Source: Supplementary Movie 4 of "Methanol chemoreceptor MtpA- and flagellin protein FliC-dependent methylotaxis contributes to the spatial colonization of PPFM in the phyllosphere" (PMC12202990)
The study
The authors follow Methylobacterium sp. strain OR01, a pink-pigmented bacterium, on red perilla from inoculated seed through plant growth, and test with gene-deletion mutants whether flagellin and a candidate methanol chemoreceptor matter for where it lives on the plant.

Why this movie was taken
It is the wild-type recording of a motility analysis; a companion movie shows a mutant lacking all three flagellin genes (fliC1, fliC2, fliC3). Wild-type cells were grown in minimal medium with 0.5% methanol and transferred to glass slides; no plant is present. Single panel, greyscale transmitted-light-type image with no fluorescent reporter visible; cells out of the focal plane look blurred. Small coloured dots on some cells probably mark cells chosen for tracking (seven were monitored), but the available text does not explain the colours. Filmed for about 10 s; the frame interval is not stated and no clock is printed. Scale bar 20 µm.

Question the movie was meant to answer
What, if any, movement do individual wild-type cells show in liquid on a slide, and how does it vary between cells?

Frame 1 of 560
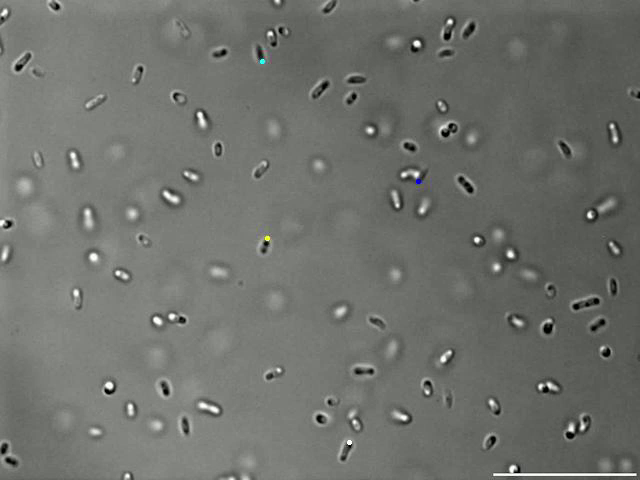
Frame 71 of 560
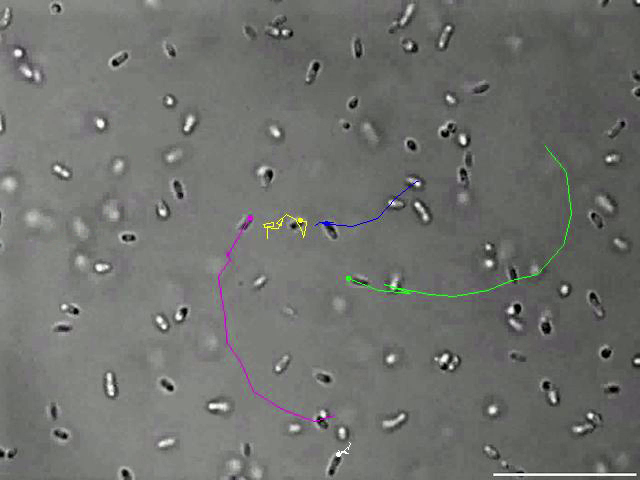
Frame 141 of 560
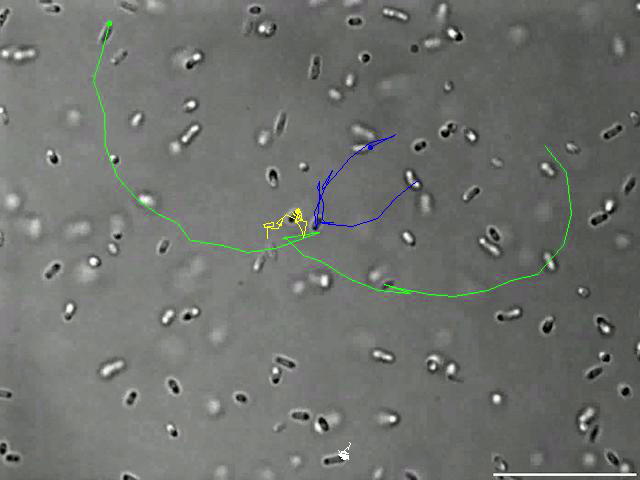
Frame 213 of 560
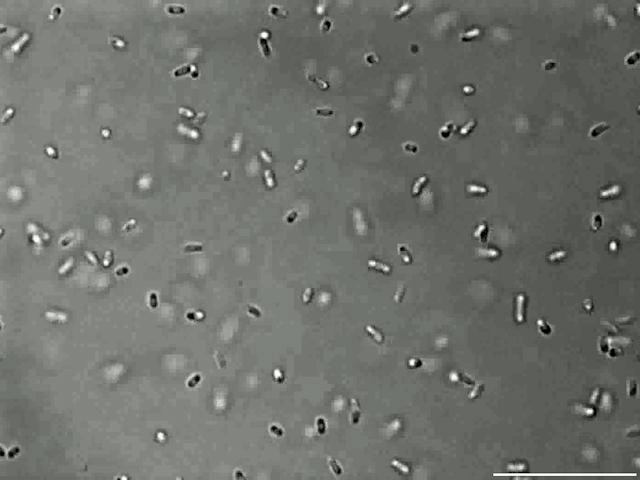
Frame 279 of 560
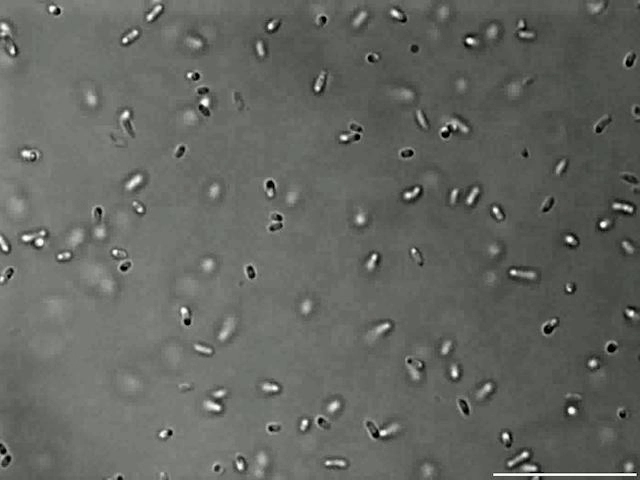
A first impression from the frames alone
Long forward runs broken by very short reversals, one followed by a new heading. Frames: this cell swims a long arc, makes a short doubled-back segment around frames 64-71, doubles back about 5 µm again near frame 96, then runs about 54 µm on a different course. Its backward legs are far shorter than its forward legs. Known: some polarly flagellated bacteria reverse briefly and then reorient by a flick. Inference: OR01 may use an asymmetric run-reverse or run-reverse-flick pattern, which the background does not mention. Collision with a neighbour could also have turned it.

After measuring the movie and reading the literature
Leaf bacterium backs up briefly, then swims on
Three of the five travelling cells marked in this film of a leaf bacterium reversed course; the fastest did so in two very short hops, but too few reversals were seen to say that short backward legs are a rule or that the cell re-aims by a special turn.

A single polar flagellum can usually push or pull a bacterium. The questions are whether the fastest marked Methylobacterium cell backs up, and whether it does so in a special way. The deciding tests, leg-duration and turn-angle distributions and sight of the filament, cannot be run on this movie.

Of five travelling marked cells, three reverse. Green swims about 43 µm, retreats 4 µm over two images, goes forward about 20 µm, stalls, hops back once, then swims about 59 µm until it leaves the field. The drawn second hop is 5.3 µm, but the body moved about 3.7 µm. In that single image the body is rotated and foreshortened, and the marked end leads both ways: the marker changed ends or the cell pivoted. So tail-first swimming is not shown there.

The "new heading" is weaker than described. Net change across the second reversal is 38-53 degrees; the rest is a clockwise arc seen in four long swimmers. The first reversal nearly resumes its old course. No measured turn is near 90 degrees, though sampling is too coarse to exclude a flick.

Asymmetry is undecided. For it: both green hops, and three small magenta steps back, two near noise. Against: magenta swims 11-12 µm with its former front end trailing, and blue makes 13 µm each way, though which end leads is unknown.

Contact is a serious contributor. Both green reversals come within about 1 µm of another cell, and magenta's long one starts beside a stationary cell. It is not required: all 40 automatic candidates were inspected and four are clear reversals without visible touching. Many others are tracking errors, so no rate or contact statistic can be trusted.

The flagellin-less control shows one sustained run against 56 and no reversal candidates, so running depends on flagellin; it cannot test reversal itself. Motor switching is inferred.

The paper plots these tracks in Supplementary Fig. 4C to show motility versus none, without discussing reversals; main Fig. 3 shows colonisation only. Its 5.8 s does not match playback, so I give no seconds.

The nearest paper opened, on Vibrio cholerae, establishes short backward and long forward runs with flicks; Pseudomonas putida shows near-180-degree reversals. I found no reversal description for Methylobacterium. What remains new is modest: this strain can reverse.

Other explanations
1. Truly asymmetric run-reverse (backward legs usually shorter), about 30%. For: green 4 and about 3.7 µm back vs 43, 20 and 59 µm forward; short magenta steps. Against: magenta 11-12 µm back; blue 13 µm each way (polarity unknown).
2. Run-reverse-flick with turns near 90 degrees, about 10%. For: rotated body at slice 23, net change 38-53 degrees. Against: no turn near 90 in displacements; green event 1 nearly resumes its course. Coarse sampling cannot exclude it.
3. Contact triggers or shapes the marked reversals, about 45% as a contributor (can coexist with the others). For: green 2 of 2 close to neighbours; magenta's long reversal starts beside a cell; candidates slightly closer to neighbours than mid-run cells (median 28 vs 33 px; 35% vs 23% under 25 px; a check, contaminated). Against as sole cause: four untouched reversals, nearest centres about 24, 50, 29 and 29 px.
4. Marker or identity error at green event 2, about 15%. The marker either changed ends or the cell pivoted. Unlikely for event 1.
5. Drift or splicing: rejected; run speed is the same during and after marking (19.4 vs 20.2 px per slice).
Probabilities are not exclusive and do not sum to one.

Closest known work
Nearest, opened: PMC8478464, Vibrio cholerae, one polar flagellum: reversal, shorter backward run, then flick (88 ± 26 degrees); forward runs about 3.6 times longer. Same: long forward and short backward legs in the green cell. Differs: 23,062 3D tracks there; here five travelling marked cells, no 90-degree turn. It also says the alphaproteobacterium Caulobacter crescentus is a run-reverse-flick swimmer with similar forward and backward durations. Left as new: only that Methylobacterium OR01 reverses at all.
Opened: PMC5711944, Pseudomonas putida, reversals near 180 degrees and opposite wall curvature for pushing and pulling; a tuft of flagella, filaments imaged.
Opened: PMC10613068, M. aquaticum 22A methylotaxis; 26 of 60 type strains swim; passages returned describe no reversals.
Abstract only: PMC7326100, jammed E. coli back out by reversal; PMC9198570, Rhodobacter sphaeroides stops instead. PMC4939472 (Caulobacter) unavailable.

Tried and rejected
The automatic tracker's 40 candidates were all viewed; 4 are clear, many are jumps to a neighbour, others ambiguous, so no rate is given. Movie 5's zero reflects lack of runs, not linker accuracy. Population curvature 15 vs 7 is not decisive. Gaps at slices 15-17 are discarded because the bodies merged. The first dot finder failed; in a check blue positions at slices 6-20 and 25 are unreliable. In a check green bodies at slices 15-17 and most blue bodies were not found, and the magenta body at slice 23 and blue at slice 24 were wrong cells, so those steps are not used. The first row of a check was mis-aimed. My first draft said magenta speaks against asymmetry; its shorter steps lean the other way, so that was narrowed.

